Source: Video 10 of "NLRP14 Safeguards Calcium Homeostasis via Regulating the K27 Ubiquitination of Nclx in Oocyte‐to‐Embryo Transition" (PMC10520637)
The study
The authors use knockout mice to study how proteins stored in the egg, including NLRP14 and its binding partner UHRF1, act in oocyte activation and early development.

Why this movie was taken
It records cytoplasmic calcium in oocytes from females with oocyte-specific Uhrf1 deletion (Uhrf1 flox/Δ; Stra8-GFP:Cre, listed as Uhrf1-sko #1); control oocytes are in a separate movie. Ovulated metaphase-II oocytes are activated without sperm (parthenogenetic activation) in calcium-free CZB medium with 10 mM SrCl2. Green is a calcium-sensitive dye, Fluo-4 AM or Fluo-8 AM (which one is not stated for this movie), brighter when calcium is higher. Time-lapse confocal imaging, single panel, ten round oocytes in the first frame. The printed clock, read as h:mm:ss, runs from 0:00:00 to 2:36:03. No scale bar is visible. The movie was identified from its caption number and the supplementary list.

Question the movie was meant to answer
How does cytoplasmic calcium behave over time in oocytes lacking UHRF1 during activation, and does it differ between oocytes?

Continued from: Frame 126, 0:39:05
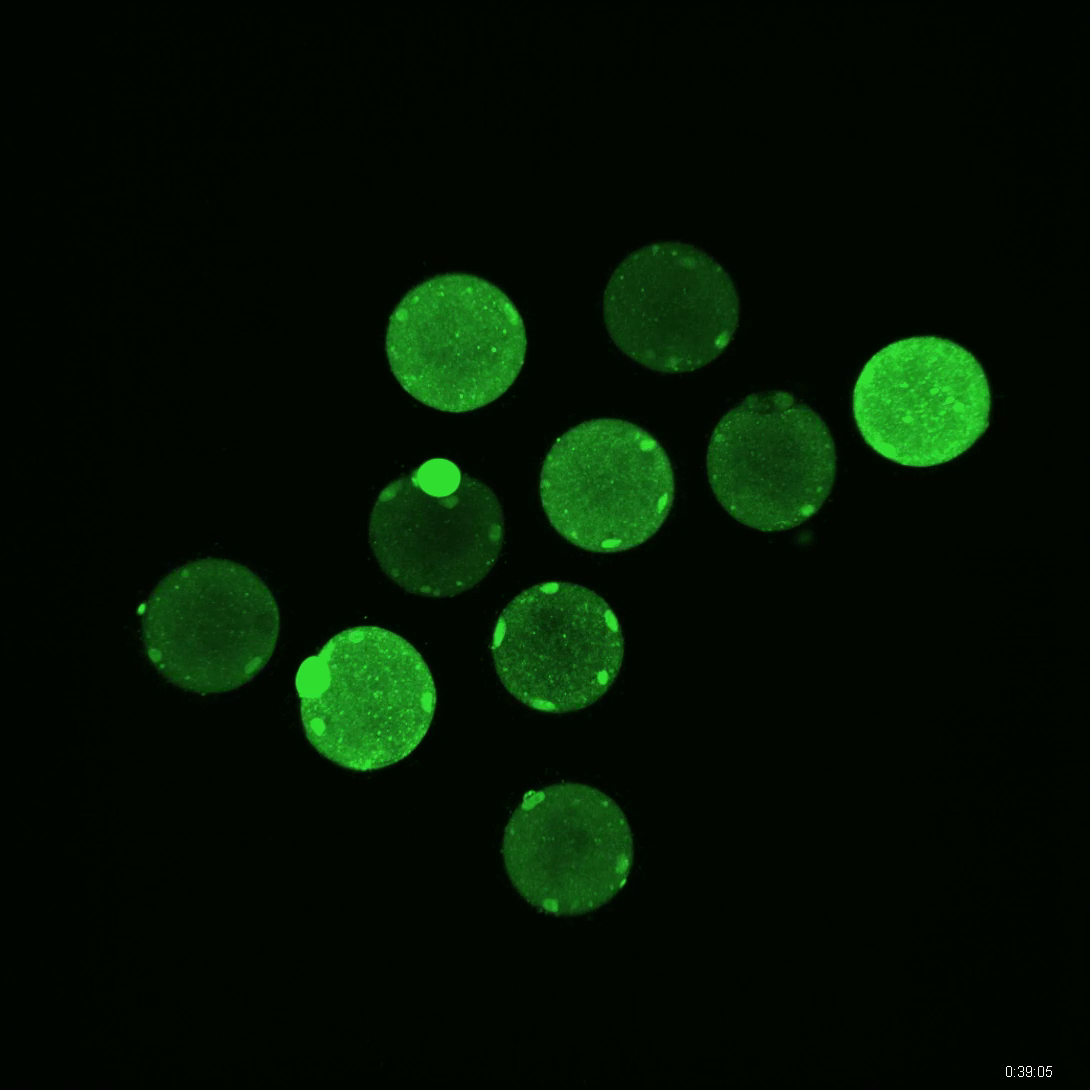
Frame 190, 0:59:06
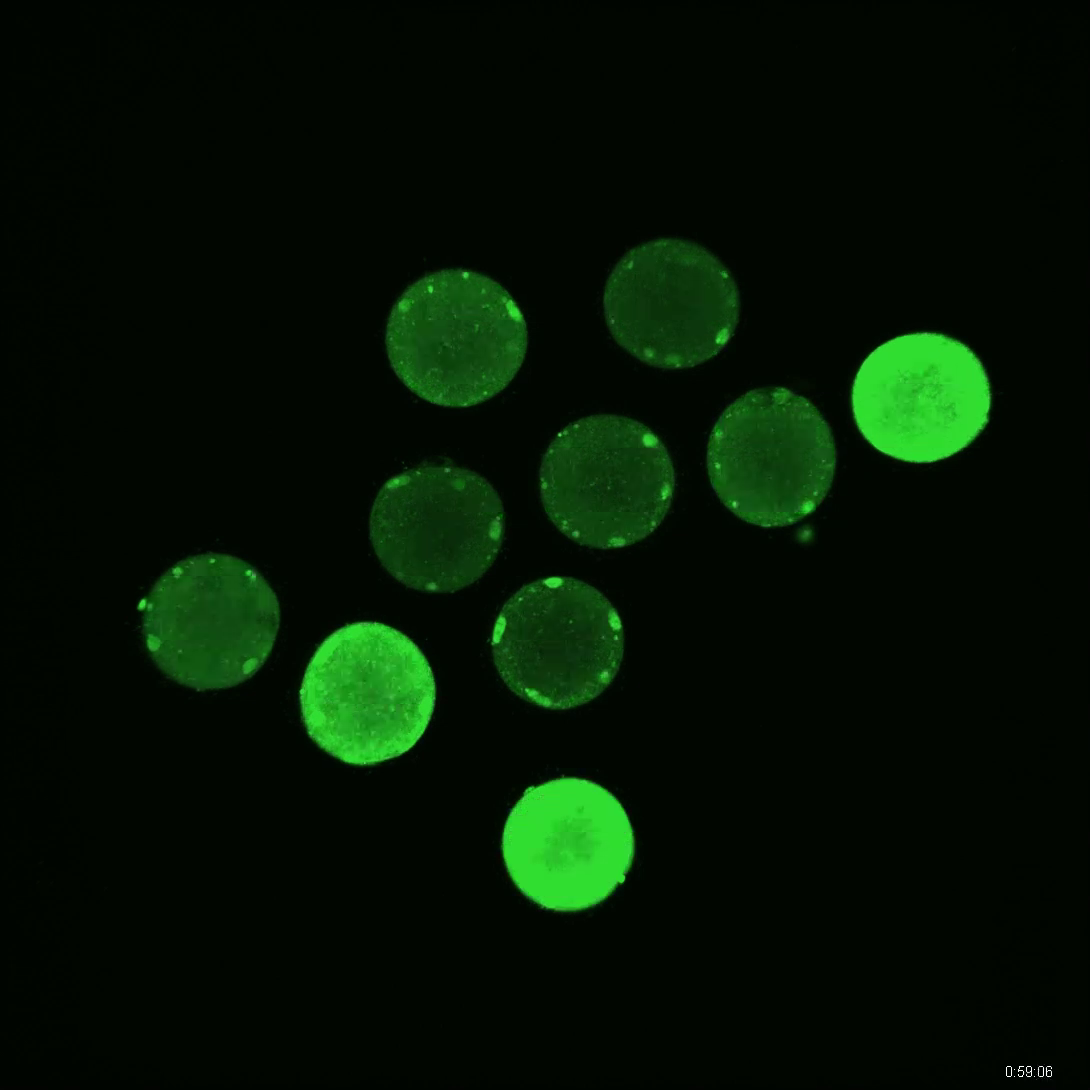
Release and refilling continue in these UHRF1-lacking eggs, but some now diverge in strength. The lowest egg's peaks grow (0:40:02, 0:48:28, then 0:58:10, nearly saturated), yet it returns to a nearly constant low signal between them. The recoveries argue against a failing membrane; probably each discharge is larger, perhaps because strontium accumulates in the refilled stores. Most other eggs cycle out of step with modest peaks about seven to ten minutes apart, and seven are low at 0:59:06, the leftmost just starting to rise.

The lower-left egg ends its first transient at 0:54:06, after 38 minutes, and refires at 0:56:55, so it can clear its cytosol. Only the rightmost egg has not dipped since 0:19:05 and is still brightening, which fits persistent release, overload or failing clearance.

Two polar bodies burst: the lower-left egg's vanishes between two frames at 0:48:09, and the second responder's collapses at 0:49:06, leaving a faint bump. The eggs and their cortical patches do not change with them and the losses are almost a minute apart, so rupture and dye loss explain this better than a focus shift.

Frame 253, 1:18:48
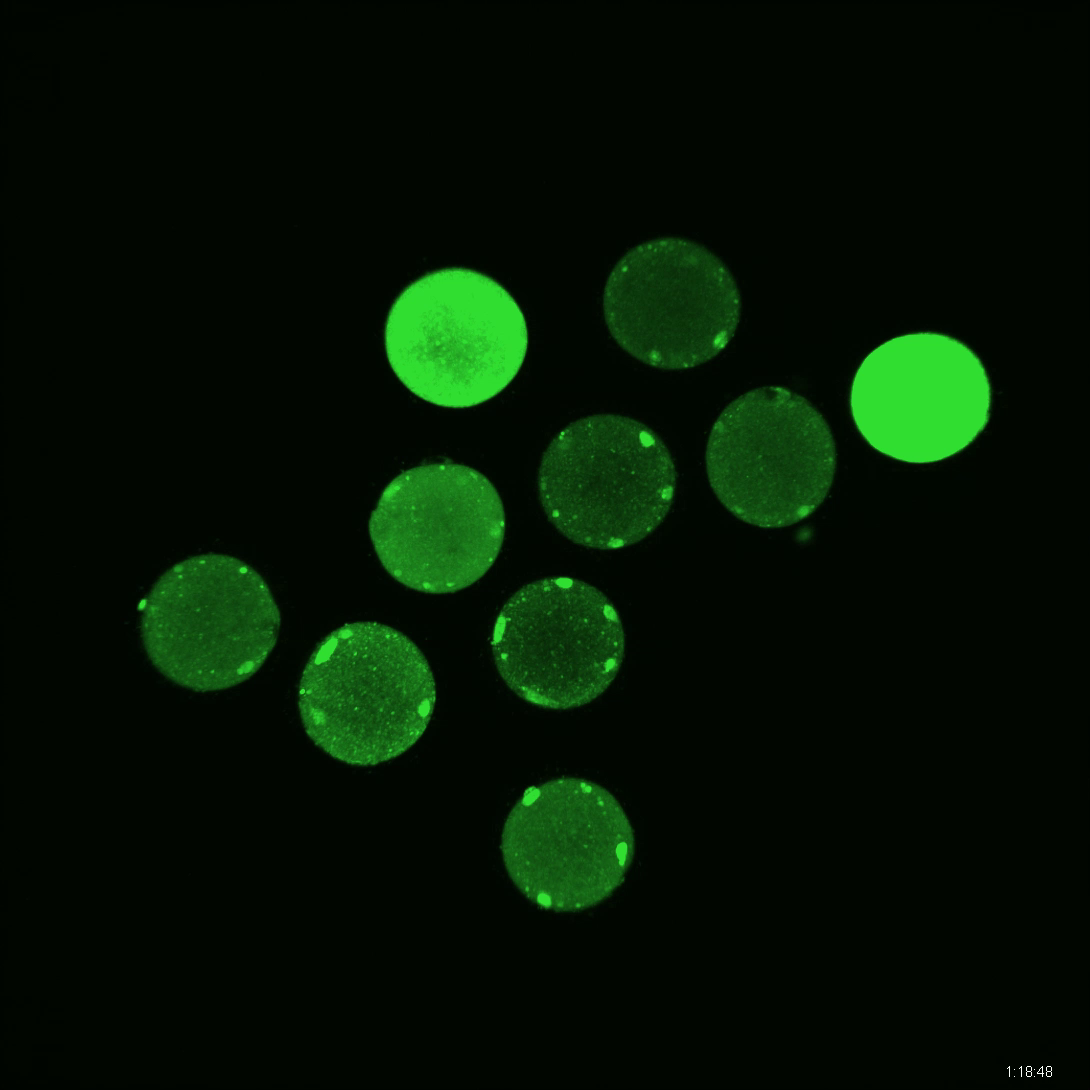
The rightmost egg can still clear much of its cytosol: at 1:14:07, after 55 minutes, its first transient ends, and it refires at 1:18:11. It settles at a raised, granular floor, so failing clearance is not the whole story; its long elevation more likely reflects prolonged release or strontium entry.

Every UHRF1-lacking egg discharges in this interval, and large discharges spread. The top-left egg's peaks grow from 1:00:21 through 1:08:48 to 1:18:11, and the lower-left's from 1:05:22 to 1:15:03, with recoveries between. The leftmost egg nearly saturates at 0:59:25 and saturates at 1:10:41; the lowest saturates at 1:09:26, about 11 minutes after its last spike. Strontium-loaded stores probably release more per event, although continuing dye loading could add to the brightness. The other eggs make modest, unsynchronized transients, mostly 10–14 minutes after their previous ones, so intervals are lengthening.

A small notch appears in the leftmost egg's cortex by 1:08:48, beside a dim cortical zone. A cortical protrusion with a one-sided furrow marks early second polar body extrusion in other strontium-activated eggs (PMC3179692), but here this is tentative.

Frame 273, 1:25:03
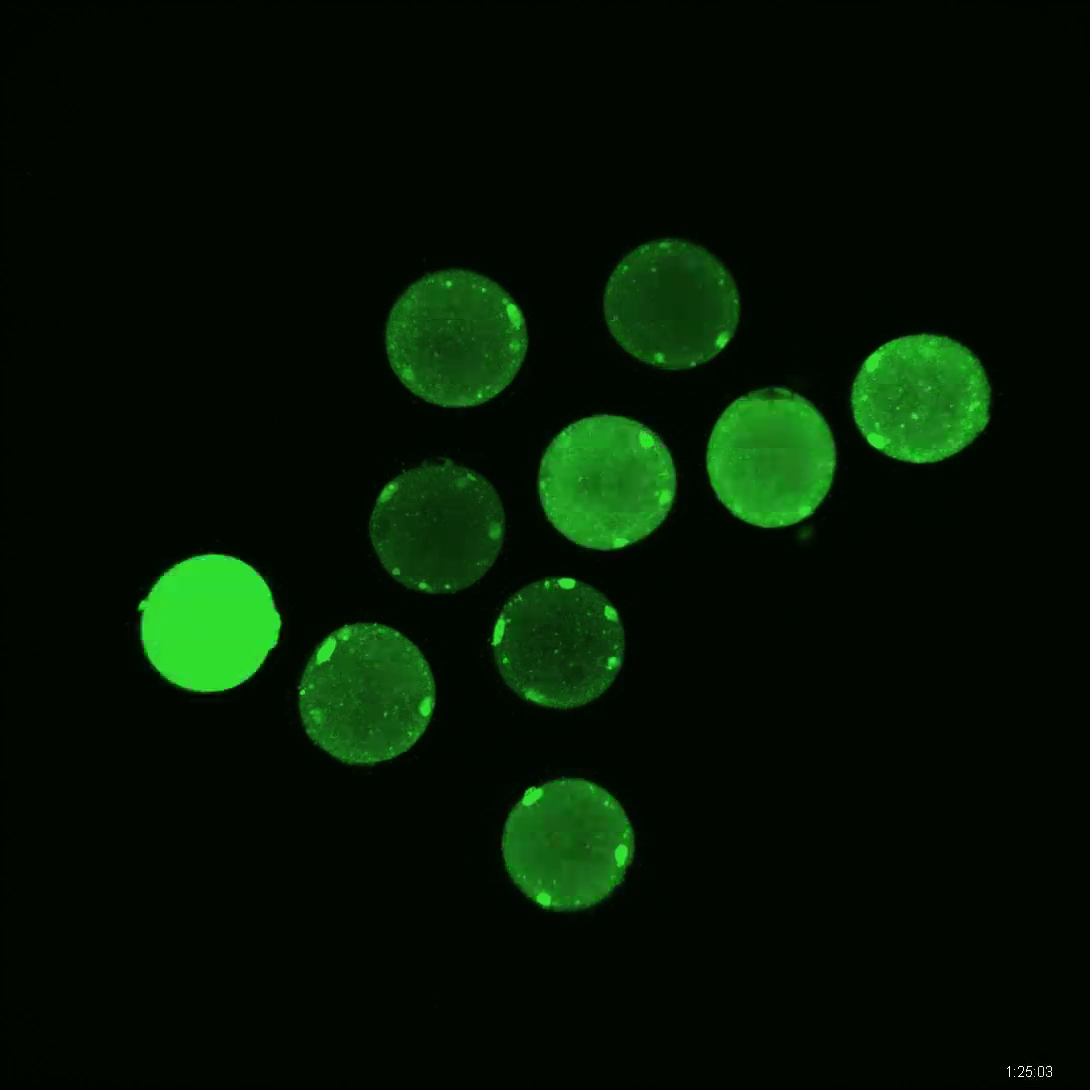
Large store discharges in these UHRF1-lacking eggs turn out to be short and reversible. The lowest egg's spike runs from 1:22:15 to 1:24:07, under two minutes even though it saturates, against three to 55 minutes for the first transients. The top-left egg clears at about 1:20:03 and the rightmost at 1:22:15, after some four minutes high. Such quick falls suggest that IP3 receptors shut, probably through calcium inhibition or store depletion, while SERCA and other pumps still cope with a heavy load.

The lowest egg's spike comes about 13 minutes after its previous one, so it is reloading steadily.

The top-right egg makes a modest transient, and the central egg and its right-hand neighbour rise within a minute of each other, probably by coincidence, since the others do not follow. The leftmost egg saturates last, about 14 minutes after its previous spike. Its cortical bump persists, but it has not enlarged enough to confirm polar body extrusion.

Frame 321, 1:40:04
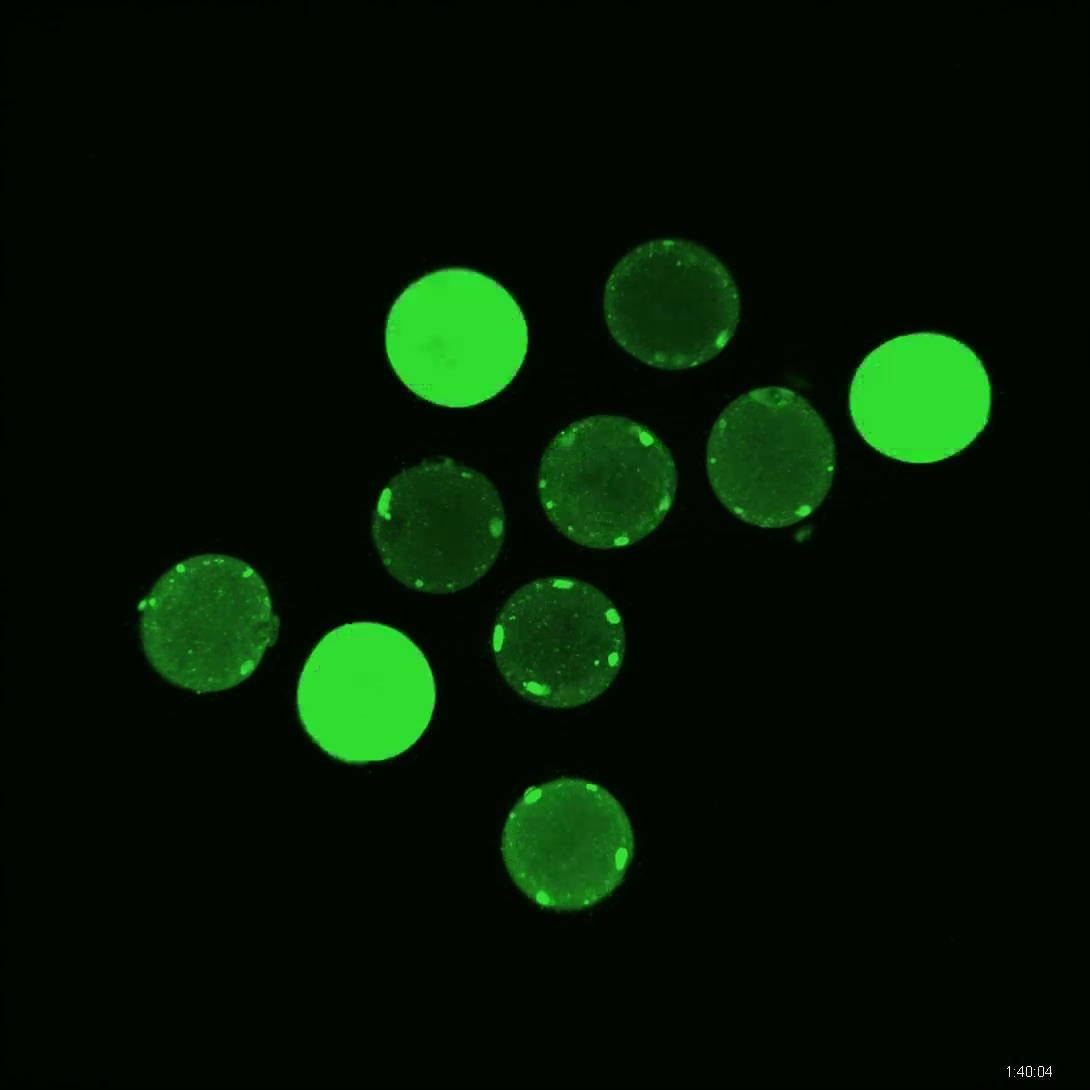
Five UHRF1-lacking eggs keep making very large discharges, each cleared within about two to three and a half minutes, so their stores still reload and SERCA and the other pumps still cope. The leftmost egg clears by 1:27:15. The lower-left fires at 1:26:37 and again at 1:39:46. The lowest saturates at 1:35:42, about 13 minutes after its last spike. The top-left and rightmost eggs fire within 20 seconds of each other near 1:29 and are high together at 1:40:04, as they were at 1:18:48, with low signal between.

Four of these eggs' large peaks therefore recur every 11–13 minutes, probably the time SERCA and strontium entry need to refill the stores. The synchrony probably reflects similar refilling times, because eggs lying between these two stay low.

The central egg (1:37:15) and the many-patched egg (1:27:15) make modest transients. The top-right egg and the central egg's left-hand neighbour stay silent throughout. The dim body that has sat on the central egg's right-hand neighbour since 0:00:00, probably its first polar body, has flattened against the cortex. The leftmost egg's bump has become a thin, rounded cap with a boundary toward the egg by about 1:38, which makes second polar body extrusion more plausible.

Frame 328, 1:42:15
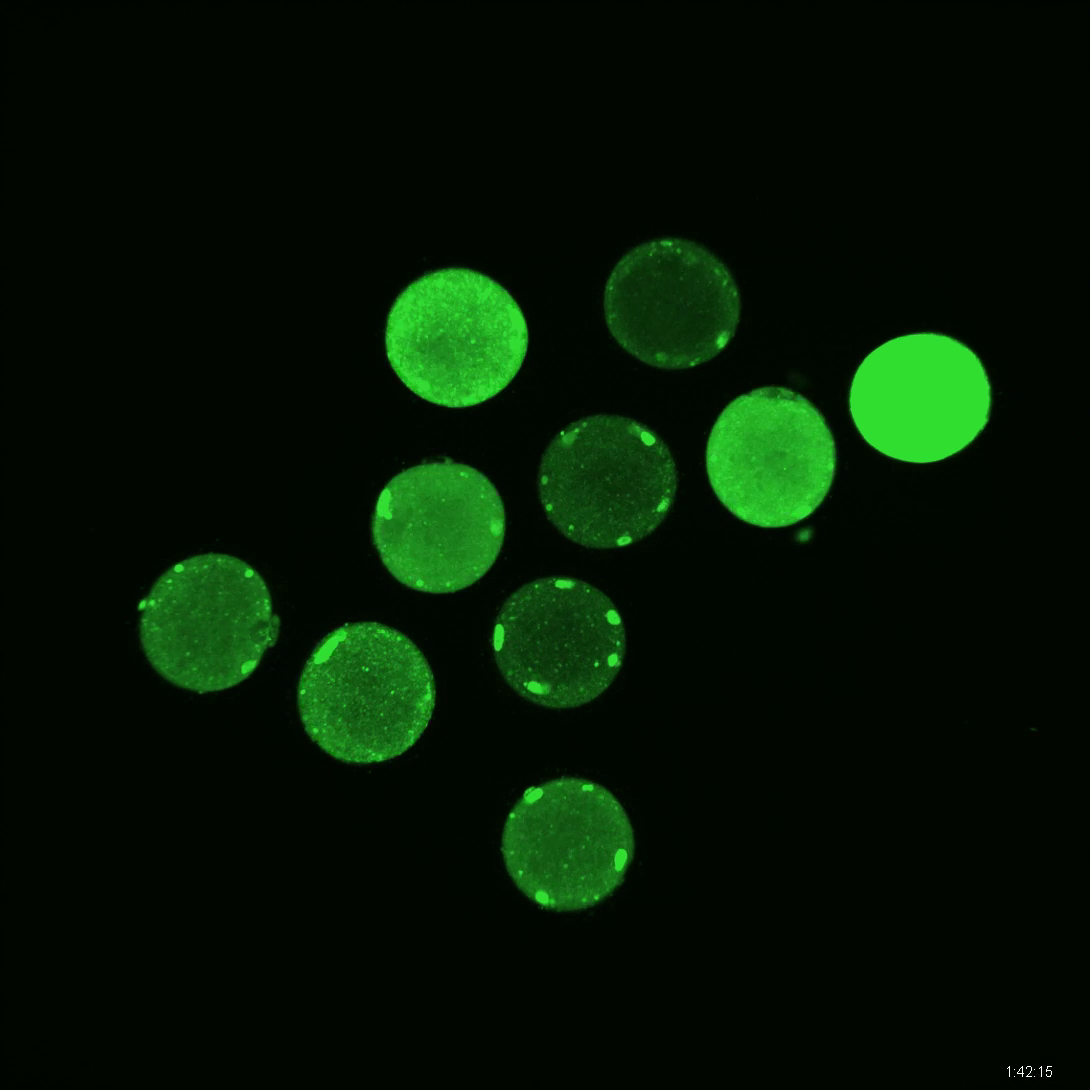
The lower-left egg ends its discharge in two stages: saturation gives way by 1:41:19, then the signal collapses within 19 seconds. Release probably tapers first, then IP3 receptors close and SERCA and the other pumps win. The top-left egg is in the slower stage, dimming throughout its cytoplasm and still elevated at 1:42:15; its centre only looks clearer because less dye signal comes from there even at rest. The rightmost stays saturated for over two minutes, so similar start times do not ensure equal durations.

The central egg's left- and right-hand neighbours fire together at 1:41:38 and hold plateaus. Their last transients began at 1:18:48 and 1:23:11, so they reloaded over about 23 and 18 minutes, longer than their earlier gaps. Slower strontium entry or store refilling could explain this. The central egg between them, which ended its own transient at 1:38:49, does not respond, which argues against a shared bath stimulus.

The flattened body on the right-hand neighbour stays dim as its egg brightens. That fits a separate compartment, probably the old first polar body.

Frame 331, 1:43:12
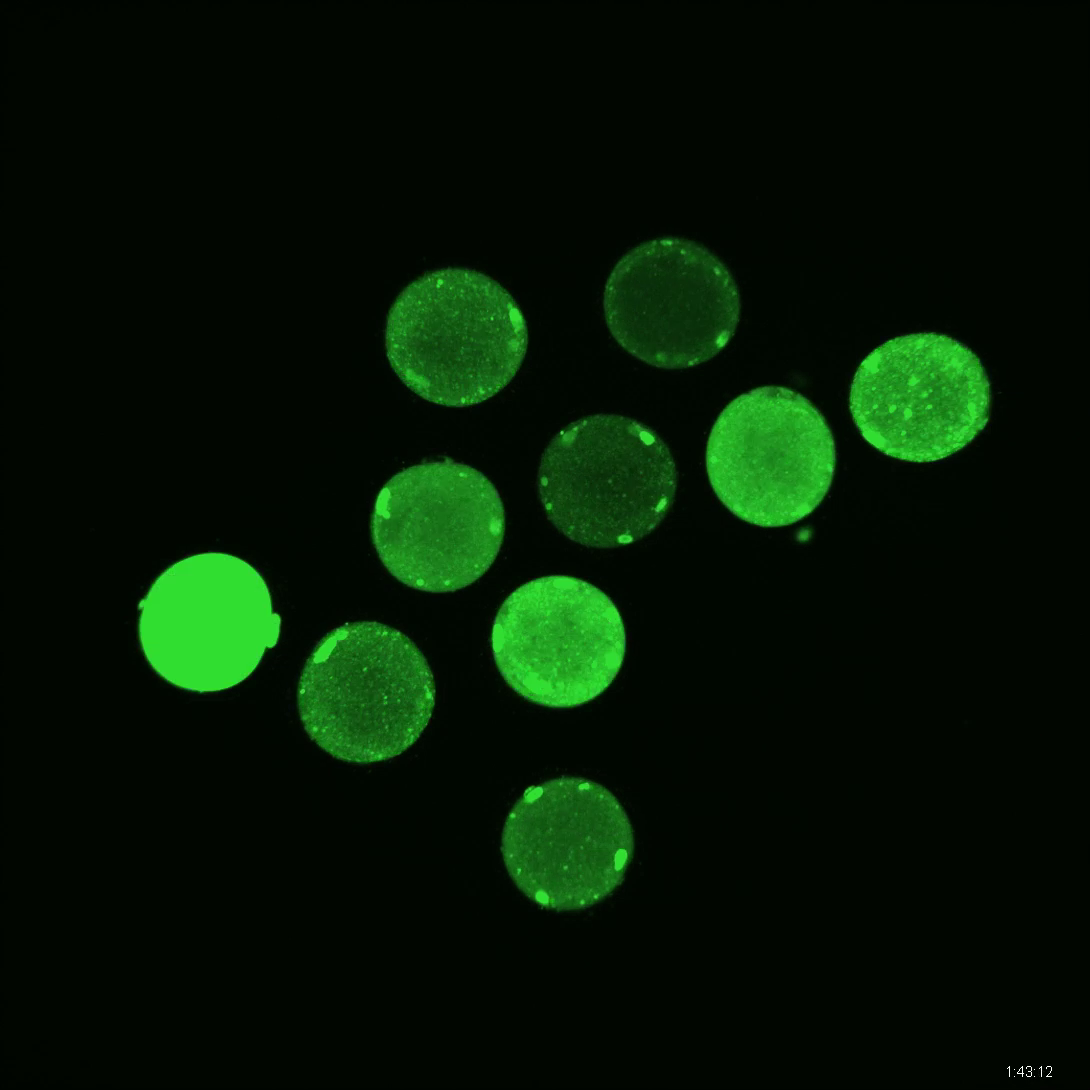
The leftmost and many-patched UHRF1-lacking eggs discharge their stores together at 1:43:12, within the same minute as two others recover. The leftmost goes from a low signal to saturation. Its last spikes (0:59:25, 1:10:41, 1:25:03, now) are about 11, 14 and 18 minutes apart, so its refilling is slowing. The many-patched egg rises from near rest to high signal, slightly stronger than its transient 16 minutes earlier, so its stores may be holding more calcium or strontium.

The leftmost egg's cap now stands out as a rounded knob about a quarter of the egg's diameter across, much more distinct than in earlier spikes, and brightens with the egg. That shape suits an emerging second polar body. Shared cytoplasm would explain the brightening, as expected before a polar body seals off, although a separate compartment could respond itself and saturation hides any difference.

The top-left egg finishes clearing to a low, granular signal, while the rightmost leaves saturation but stays raised, matching the staged decline of the lower-left egg. The central egg's two neighbours hold their plateaus, probably because weaker release continues to balance SERCA uptake.

